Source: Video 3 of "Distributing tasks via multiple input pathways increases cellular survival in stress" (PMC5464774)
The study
The authors expose single yeast cells to sorbitol that changes over time and ask what the two input branches (Sln1 and Sho1) of the network activating the kinase Hog1 each contribute, comparing wild type with mutants that have only one branch.

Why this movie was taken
It is part of the survival measurements, here for a fluctuating ramp of sorbitol from 0 to 1.2 M over about 2 h. Three DIC (transmitted light, no fluorescence) panels, labelled left to right: WT; Ssk1Δ (Sho1 branch only); Ste11Δ (Sln1 branch only). Each is a representative field of the ALCATRAS microfluidic device, where cells are held between pairs of PDMS pillars in regular arrays. The top-right graph plots sorbitol (M) against time (h); on it, sorbitol starts rising between 1 and 2 h. White arrowheads were added by the authors to single out cells. The clock at bottom right reads h:min, 00:00 to 09:56. No scale bar.

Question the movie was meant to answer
What happens to individual cells of each strain, including their growth and survival, during and after a fluctuating rise in sorbitol?

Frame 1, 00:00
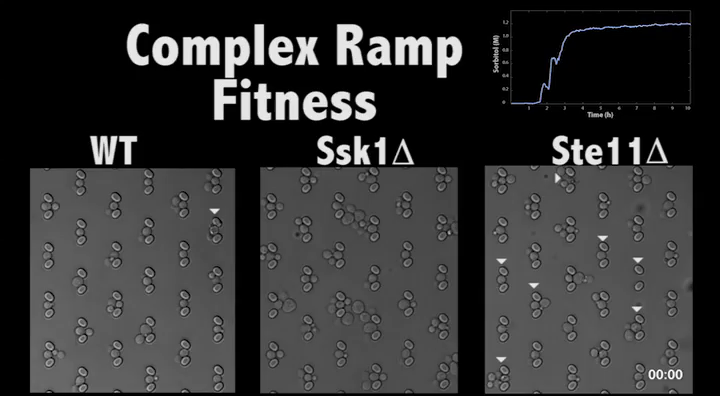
Budding yeast balance water loss by making glycerol, and the kinase Hog1 drives that response. From other work, a rise in external osmolarity draws water out and lowers turgor. Two branches report this to the kinase Pbs2, which activates Hog1: Sln1, a phosphorelay acting through Ssk1 and the kinases Ssk2/Ssk22, and Sho1, acting through Ste11. Active Hog1 retains and synthesises glycerol and briefly delays the cell cycle, so that volume and growth can recover. Deleting SSK1 leaves only Sho1 input, and deleting STE11 leaves only Sln1 input. The experiment asks whether either branch alone can keep cells growing and alive as sorbitol climbs unevenly.

At 00:00 the graph puts sorbitol near zero, so these cells should not yet face the stress. Most cells in all three strains are round, smooth and plump, consistent with intact turgor, and several carry small buds or sit beside probable daughters, as expected of a proliferating population. Ssk1Δ has some larger clusters, which may only reflect loading. The arrowed wild-type cell differs: its rough, high-contrast interior suggests it is already damaged or dead, before any sorbitol. Two of the seven arrowed Ste11Δ traps also hold abnormal cells, one with a mottled interior near the right edge and one shrunken and strongly textured at the lower left, so some damage in this strain predates the stress too. Another arrowed Ste11Δ trap is empty, so an arrow there can only refer to a cell that arrives later. Most of the other arrowed cells look smooth.

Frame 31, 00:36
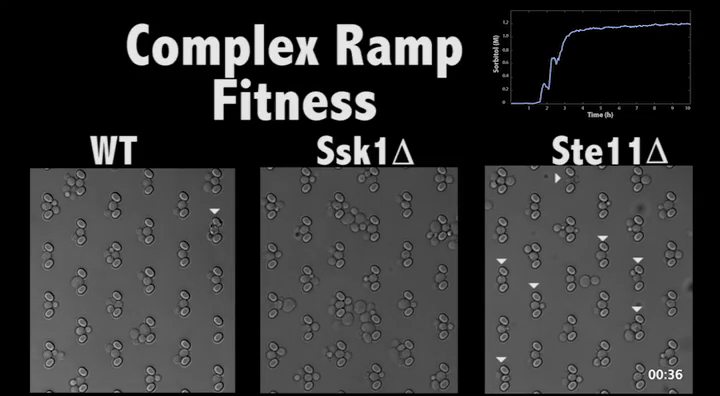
All three strains are still proliferating without osmotic challenge: the graph keeps sorbitol near zero at 00:36, so neither branch has yet been tested. In wild type, several trapped cells carry growing buds, and one mother-daughter group near the lower middle gains small buds within about 12 min that enlarge by 00:36. Bud growth needs turgor to push the wall outward while polarised secretion feeds it new material, so these cells are probably well hydrated and cycling. Ssk1Δ clusters stay plump, and a small bud enlarges on one arrowed Ste11Δ cell, so losing one branch causes no obvious defect at rest.

The arrowed wild-type cell keeps its rough interior and does not bud, which strengthens the view that it was compromised before the ramp. The two textured arrowed Ste11Δ cells likewise show no recovery and no new bud. The arrowed Ste11Δ trap that was empty has caught a cell by about 00:17. Elsewhere a budded wild-type cell leaves its trap between 00:18 and 00:24, and some neighbours of trapped Ste11Δ cells also disappear. Flow probably carried them away, so these losses should not be counted as deaths.

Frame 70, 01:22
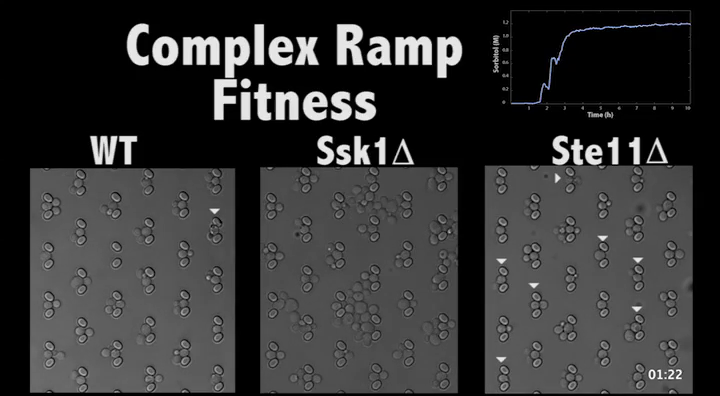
The cells are still proliferating at low osmolarity. At 01:22 the graph places the sorbitol rise just ahead, so this interval is the last unstressed baseline and Hog1 should still be near basal activity. Wild-type mothers start new cycles at different times: two cells near the arrowed one show small buds by about 01:00-01:10, and these are clearly larger by 01:22. That steady growth fits intact turgor and polarised secretion. It also means the ramp will reach cells at mixed cell-cycle stages.

One Ssk1Δ cell near the right edge elongates from about 01:00 and is clearly tapered by 01:22, before any sorbitol, so whatever polarises its growth is not the ramp. Ste11Δ cells also add neighbours around some traps, and the large lower Ssk1Δ cluster persists and spreads. Cell number is a poor measure of division here, because a Ssk1Δ group shifts to neighbouring traps between 00:50 and 01:00, one wild-type trap empties, and a loose Ste11Δ pair disappears, probably through flow.

The arrowed wild-type cell remains rough and unbudded. In Ste11Δ, the textured arrowed cell at the lower left is replaced by a smooth one by 00:42, so later events there concern a newcomer. The mottled arrowed cell near the right edge is unchanged. The remaining arrowed Ste11Δ cells look healthy, and two show growing or full-sized buds.

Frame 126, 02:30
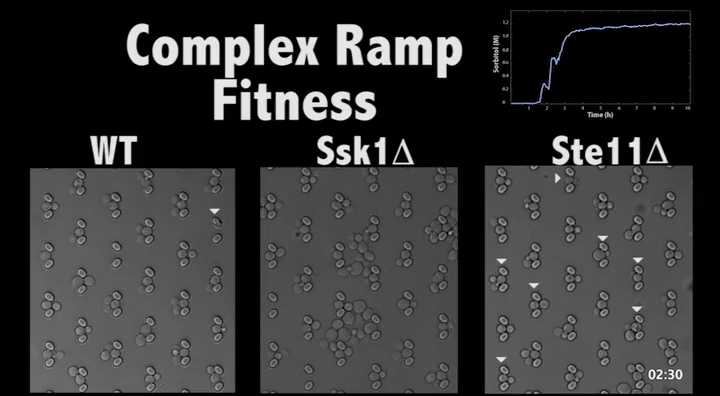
Sorbitol now starts testing both branches: the graph rises from about 01:36 to roughly 0.3 M, dips to about 0.2 M near 02:08, jumps to about 0.7 M within some 15 min, and eases toward 0.6 M by 02:30. Each rise should draw water out and activate Hog1, while each dip lets cells regain water and probably eases signalling, though DIC does not show Hog1 activity. No strain collapses, and all three still start buds. A lower-right wild-type cell forms a small bud by about 02:06 that is larger at 02:30. A Ssk1Δ mother at the lower right buds by about 01:55. Two arrowed Ste11Δ cells bud at about 01:36 and 02:06. Cell-cycle entry is therefore still possible early in the ramp with either branch alone. Most trapped mutant cells stay smooth. The mottled Ste11Δ cell near the right edge is the clear exception and was so before the stress. Modest shrinkage would be hard to see at this scale.

The arrowed, already damaged wild-type cell disappears between 02:06 and 02:18, leaving little in its trap. Washout or disintegration could explain this; it is not evidence of ramp-induced death. Ssk1Δ clusters break up and shift, probably through flow. The Ssk1Δ cell that was already tapering before the ramp is now clearly elongated.

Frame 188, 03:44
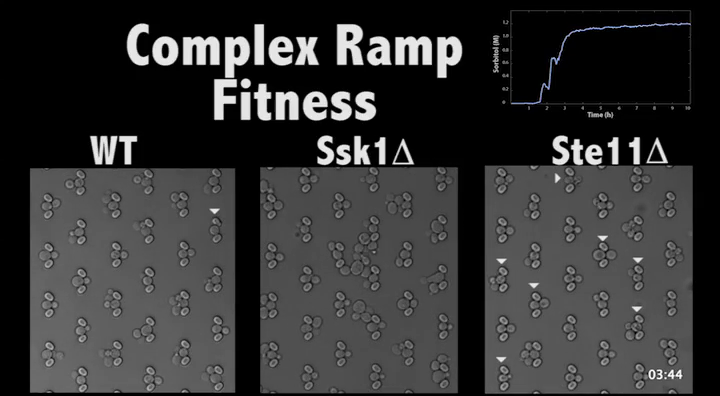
The cells are now holding turgor and continuing to bud as sorbitol completes its main climb, from about 0.65 M through a small dip to roughly 1.1 M by 03:44. This plateau removes the brief relief that dips gave, so glycerol must now stay high, presumably through sustained or repeated Hog1 activity that DIC cannot show. Wild type copes well: a cell washed into an empty trap by 03:06 carries a small bud that is clearly larger at 03:44. Another mother loses its large neighbour by 03:18 and then displays a small bud that persists, so polarised growth continues near full stress.

The cell now in the arrowed wild-type trap is a newcomer, not recovery of the damaged one.

Both mutants also keep budding through the steepest part of the climb. At least five Ssk1Δ mothers start new buds between about 02:50 and 03:44. In Ste11Δ, unarrowed mothers bud at about 02:40 and 03:00, one arrowed cell enlarges its bud to nearly full size, and another starts a small bud by about 03:37. Either branch alone therefore supports new growth here, not only survival. Several arrowed Ste11Δ cells look more textured inside, but one of them is the cell with the growing bud, and some wild-type cells show the same contrast, so it probably reflects vacuoles or denser cytoplasm as much as damage. The Ssk1Δ clusters thin further, probably through flow.

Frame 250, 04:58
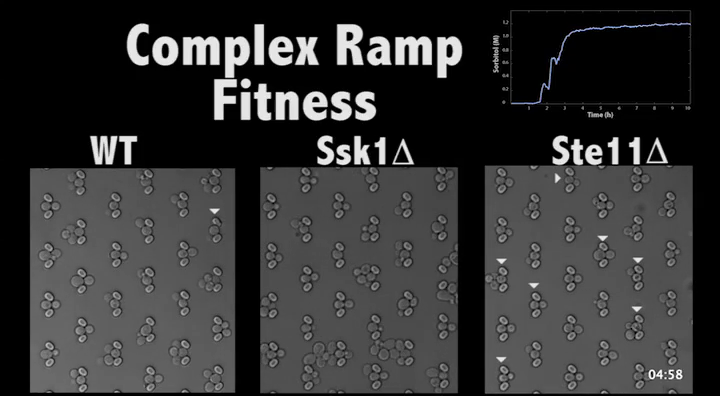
All three strains now face a nearly constant load of just over 1.1 M sorbitol, so each must hold its internal glycerol high without the relief of the earlier dips, and all three keep growing under it. Wild type still looks well adapted: most trapped cells are smooth, and several carry buds or gain neighbours by 04:58, although flow may have brought in some of these.

Ssk1Δ mothers are cycling as well as surviving. One at the left edge sheds its daughter and carries a new bud by about 04:11, and another at the lower left grows one bud to large size and starts the next by about 04:40. Sho1 input alone thus sustains turgor and cell-cycle entry. Their loose clusters disperse and reappear at other traps, which is transport and says nothing about fitness. The elongated Ssk1Δ cell keeps its shape as it shifts to another trap near 04:30. A single cell cannot show a strain effect.

In Ste11Δ, at least four unarrowed mothers start new buds between about 04:00 and 04:15, and two arrowed cells do the same, so Sln1 input alone also permits growth. The arrowed cells differ from one another: one bud nears full size within about half an hour, while another, started by 03:37, has barely grown by 04:58. One arrowed cell near the right edge stays small and unbudded, and the mottled one below it is unchanged since the start. Any failure of the Sln1-only strain is confined to individual cells.

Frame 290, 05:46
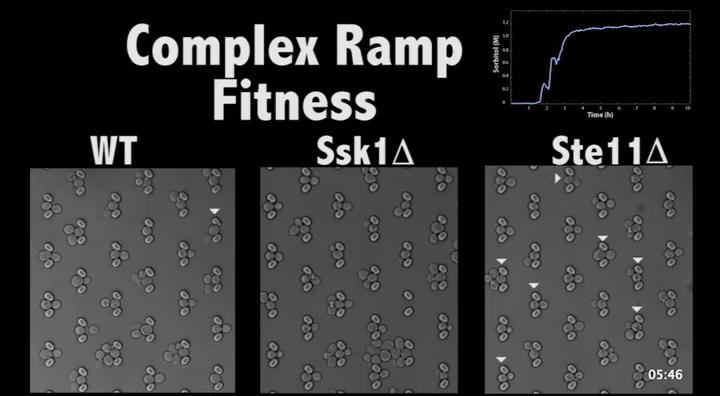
Wild-type cells are completing successive division cycles at a nearly steady 1.1-1.2 M sorbitol, so their growth is sustained rather than a last cycle started before the stress. One large central mother keeps an enlarging neighbour until about 05:22 and loses it by 05:30. A small bud is visible by 05:36 and is larger at 05:46. A mother near the right edge likewise loses a neighbour early, then enlarges a new bud from about 05:22. Such growth needs restored turgor and polarised secretion. It suggests that retained glycerol now balances the external sorbitol and that any Hog1-imposed cell-cycle delay has eased, though neither is visible here.

The mutants do the same. At least four Ssk1Δ mothers carry new buds that enlarge, two of them from about 05:00. The elongated Ssk1Δ cell leaves its trap, probably washed out, so its fate is unknown.

Several unarrowed Ste11Δ mothers also start or enlarge buds. Among the arrowed ones, one bud keeps enlarging, another is already near full size and hardly grows, and a third stays small. The mottled cell and the small unbudded one near the right edge do not change. This looks more like cells that differ in how fast they grow, or have stopped, than like damage spreading through the population.

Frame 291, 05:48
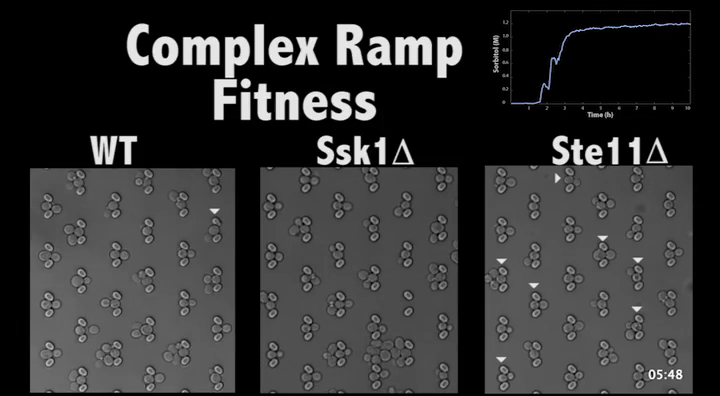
All three strains hold a steady state over these two minutes, with sorbitol essentially flat at just under 1.2 M. Wild-type mothers keep their smooth outlines and the buds or neighbours they had at 05:46, with no measurable enlargement. That is expected, because a yeast bud takes tens of minutes to grow, and a well-adapted cell only needs to keep replacing the glycerol it loses or dilutes by growth. The lack of shrinkage fits a stable water balance, whereas sudden water loss could show within minutes. One upper-left wild-type neighbour looks sharper, but a small shift in position or focus could explain that.

Ssk1Δ cells remain intact. In Ste11Δ, a trap near the right edge appears to lose part of its small neighbouring group, probably to flow, while the textured arrowed cells neither recover nor visibly collapse. The interval is too short to distinguish arrest from slow growth in either mutant.

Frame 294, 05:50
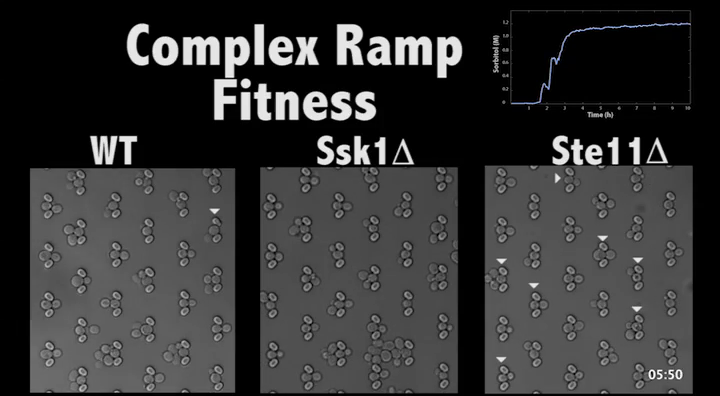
All three strains stay in nearly the same state over these two minutes, with no visible bud emergence, shrinkage or lysis, while the graph holds sorbitol just under 1.2 M. What changes is cell separation and transport. A Ste11Δ mother near the right edge loses its large neighbour, keeping only a small remnant, while its own outline stays smooth. If that neighbour was its daughter, the pair had already divided and flow removed it. An empty Ssk1Δ trap gains a smooth, unbudded cell, too abruptly for division, so flow delivered it.

Wild-type mothers keep smooth outlines and their attached buds and neighbours show no measurable growth, as expected when a bud needs tens of minutes to enlarge. The large Ssk1Δ group near the bottom stays plump and intact, consistent with Sho1 input alone sustaining water balance, probably through continued glycerol retention. The mottled, arrowed Ste11Δ cell neither recovers nor collapses. Its persistence is compatible with a dead cell whose wall still holds its shape, or with a living but arrested one, and DIC over this interval cannot separate the two.

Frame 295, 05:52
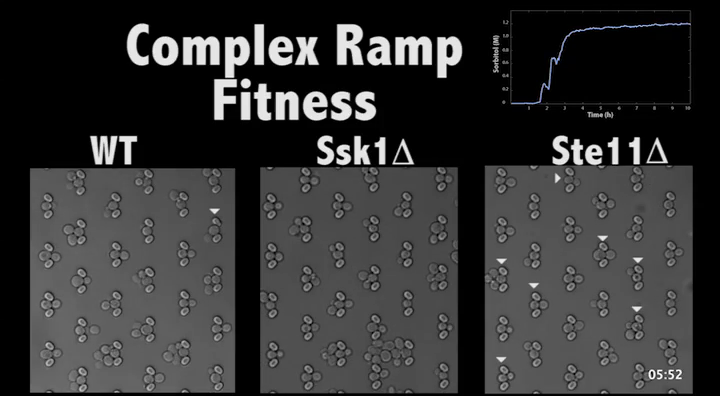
A wild-type mother near the upper left sheds its large neighbour between 05:50 and 05:52, while its own outline stays smooth and its size holds. If that neighbour was its daughter, the pair had finished cytokinesis and the wall between them had already been cut: in budding yeast, chitinase and glucanases secreted mainly from the daughter side digest the septum, after which flow can pull the cells apart. The abrupt loss, with no shrivelled remnant, fits washout rather than lysis. A neighbour that had merely lodged there would leave the same way.

A small, faint protrusion now shows on that side of the mother. It is probably a new bud, meaning the mother re-entered the cycle before its neighbour left, but only later enlargement would distinguish this from a bit of debris.

The other wild-type cells and both mutants show no clear change at just under 1.2 M sorbitol, and the textured Ste11Δ cells remain unresolved.

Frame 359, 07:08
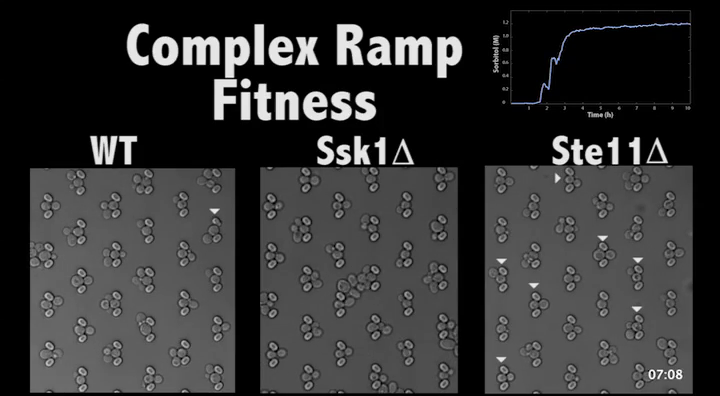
Wild-type cells are completing bud cycles in just under 1.2 M sorbitol. The faint protrusion on the upper-left mother at 05:52 was a real bud, since it enlarges steadily through 06:30. A lower-left mother loses its large neighbour by 06:06, shows a small bud at 06:18, and carries a large one by 06:54. A central mother sheds its neighbour between 06:42 and 06:54, and a new bud is already present. Repeating this needs more than survival: the cells must sustain turgor and polarised secretion while making enough glycerol to fill each growing bud, probably with Hog1's cell-cycle delay relieved.

Both mutants cycle too. Ssk1Δ mothers at the bottom start new buds between about 06:15 and 06:30, and at least seven unarrowed Ste11Δ mothers do so between about 06:05 and 07:00, in plain view on the mother's free side rather than by capture. The Ssk1Δ clump near the bottom disperses, and another appears mid-field by 06:54, which is transport of intact cells.

The arrowed Ste11Δ cells fall behind. None starts a new bud in this interval. Two carry buds that have reached a final size and stay put, two carry buds that are still enlarging slowly, and one at the left edge loses most of its neighbours by 06:05 and remains with a single one. The small cell and the mottled cell near the right edge stay unbudded. This strengthens the case for arrest or death in these individuals without distinguishing the two.

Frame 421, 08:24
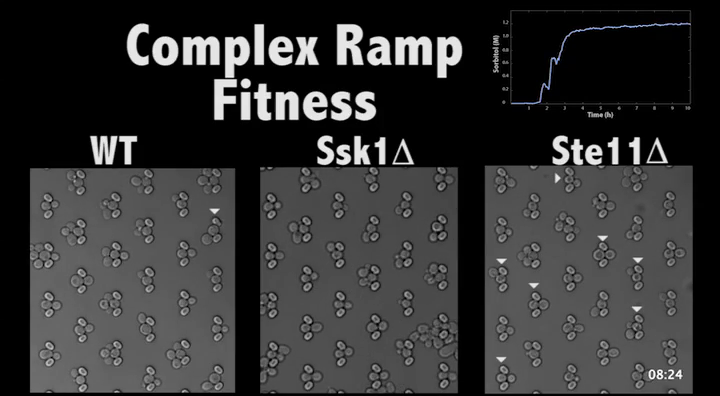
Sho1 input alone continues to support new bud growth as well as survival in just under 1.2 M sorbitol. One central Ssk1Δ mother shows a small bud by about 07:20 that is clearly larger by 08:24. Another loses its large neighbour by about 07:40 and then carries a small bud that grows only modestly. Bud growth needs turgor, so Ssk2/Ssk22 input through Ssk1 is evidently not essential at this plateau, probably because Sho1–Ste11 signalling still maintains enough glycerol.

Several Ssk1Δ cells are elongated. In other work, only the Sho1 branch causes crosstalk to the mating pathway when Hog1 fails (PMC8533825), which could prolong polarised growth. Yet oval daughters also form in wild type and in Ste11Δ, which lacks that kinase, so slow or prolonged bud growth at high sorbitol is at least as likely. The mid-field clump disperses by 07:20 and another appears at the right edge by 08:12, again transport.

Wild-type mothers mostly keep cycling. The large central one has kept the same bud throughout, so it is slow or stopped. The newcomer in the arrowed wild-type trap and its large neighbour also stay unchanged.

Unarrowed Ste11Δ mothers still enlarge buds, though one near the bottom centre keeps a tiny bud that does not grow. All the arrowed Ste11Δ cells lack new buds, and those already carrying one enlarge it little or not at all. This is consistent with lasting arrest or death.

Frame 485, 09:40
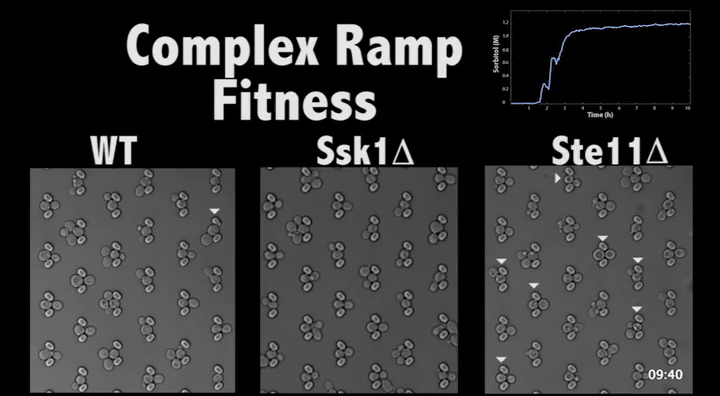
Wild-type cells are still turning over bud cycles after more than six hours near 1.1-1.2 M sorbitol, so their adaptation is lasting. An upper central mother loses its large neighbour by 08:30 and a smaller bud already beside it grows large by 09:40. A lower central mother sheds its elongated daughter between 09:02 and 09:14, then shows a small bud. Each cycle needs extra glycerol to fill the new volume, probably through continued low Hog1 activity. Not every wild-type cell cycles: the large central mother still carries the bud it has held since about 05:40. Whole groups vanish from the top right and left edge, most likely through flow.

At least five Ssk1Δ mothers start new buds between about 08:40 and 09:25, so Sho1-only cells also cycle this late. An upper-left trap gains neighbours, by budding or capture.

Unarrowed Ste11Δ cells still bud. The bright specks in one upper-left Ste11Δ group resemble the young buds seen elsewhere and probably are buds, so they do not show late damage. Rough material that lodges beside an upper central Ste11Δ mother by 09:24 looks like debris, and the mother itself is little changed. Similar specks beside two wild-type mothers are a mixture: some may be buds, but one pair has not grown for hours. No arrowed Ste11Δ cell starts a bud. The mottled one near the right edge has become brighter and more uneven inside, which favours death over arrest for that cell.

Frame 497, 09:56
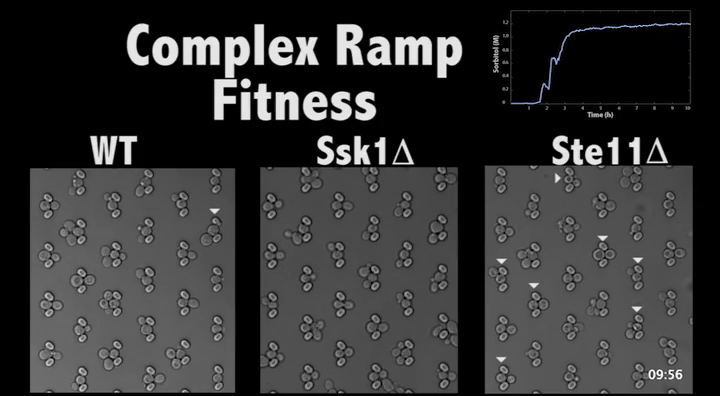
Wild-type mothers near the right edge are starting new buds almost as soon as the previous neighbour leaves, so cell-cycle re-entry is fast even at about 1.2 M sorbitol. One loses its large neighbour by 09:44, another between 09:48 and 09:50, and each then shows a tiny protrusion on its free side. If the departed neighbours were daughters, septum digestion was already complete and flow removed them. The protrusions are probably young buds, but the movie ends before growth can confirm it.

A Ssk1Δ mother on the left likewise swaps a large neighbour for a small bud, and the upper-left Ssk1Δ group loses some neighbours, leaving its trapped cell intact. Several Ste11Δ traps also lose smooth neighbours, again more like washout than lysis. The specks in the upper-left Ste11Δ group have enlarged into small knobs by 09:56, as young buds would.

The arrowed Ste11Δ cells end as they were: four with the one bud they made after sorbitol reached its plateau level or nearly so, one with an old neighbour, one small and unbudded, and one mottled since the start. The newcomer in the arrowed wild-type trap also ends without a new bud. Overall, either branch alone lets most visible cells grow and divide, but Ste11Δ leaves a minority stalled. Washout prevents a survival count.

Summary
Budding yeast offset osmotic water loss by accumulating glycerol under the control of Hog1, which Sln1 and Sho1 activate through Pbs2. Most cells looked healthy before sorbitol rose at about 01:36, except the arrowed wild-type cell and two arrowed Ste11Δ cells that were already textured at 00:00. Sorbitol climbed with dips to about 0.7 M by 02:22 and 1.1 M by 03:44, then crept to nearly 1.2 M. Cells of all three strains budded during the climb and went on budding at the plateau, many at intervals of about two hours. This requires turgor, polarised secretion and probably sustained glycerol, so either branch alone can support growth. A minority stalled, mostly in Ste11Δ: four arrowed cells made one bud at about 03:37–04:20, enlarged it, quickly or slowly, and started no other by 09:56, while three showed no clear new bud of their own late in the movie. Hog1, glycerol and viability were not visible, and flow repeatedly removed and delivered cells.

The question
The movie answers this partly. Wild-type cells keep dividing (05:22–05:46, 05:52–07:08, 08:24–09:40), although one large central mother held the same bud from about 05:40. Many Ssk1Δ mothers bud repeatedly from 02:50 to 09:56. Most unarrowed Ste11Δ mothers bud too, but all seven arrowed traps end with cells that have stopped. The arrowheads number one in wild type, none in Ssk1Δ and seven in Ste11Δ. In the companion movie of a sudden 1 M step, where arrows mark arrested or dead cells, they number two, seven and one. If they mean the same here, Sln1 input alone protects less well against this ramp and Sho1 input alone less well against a step. Some arrowed traps changed occupants or held cells damaged before stress, so not every arrow reports ramp-induced failure. Washout, one field per strain and no viability marker prevent survival rates.

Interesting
1. Several Ste11Δ cells start one bud around 04:00 and then stop, while neighbours cycle. They may fail to sustain Hog1 output or glycerol after the ramp, or differ in age or reserve. Confidence is high for the stall and low for its cause or for death. Track Hog1-GFP nuclear entry, a bud-neck marker and propidium iodide in the same cells.

2. Some cells are elongated at high sorbitol. Crosstalk from Sho1 to the mating pathway is known when Hog1 fails (PMC8533825), but one Ssk1Δ cell elongated from about 01:00, before sorbitol, and oval daughters appear in wild type and Ste11Δ as well. Prolonged polarised growth is a simpler guess. Confidence is low. Compare aspect ratios across strains, with a FUS1 reporter and deletion of STE7 or KSS1.

3. Some wild-type mothers show a new bud soon after, or even before, losing a neighbour (05:52, 06:54, 09:44–09:50). Cell separation may lag the next cycle's start. Confidence is moderate for the timing but low for lineage and any link to stress. Time septin rings, Whi5 exit and separation with and without sorbitol.

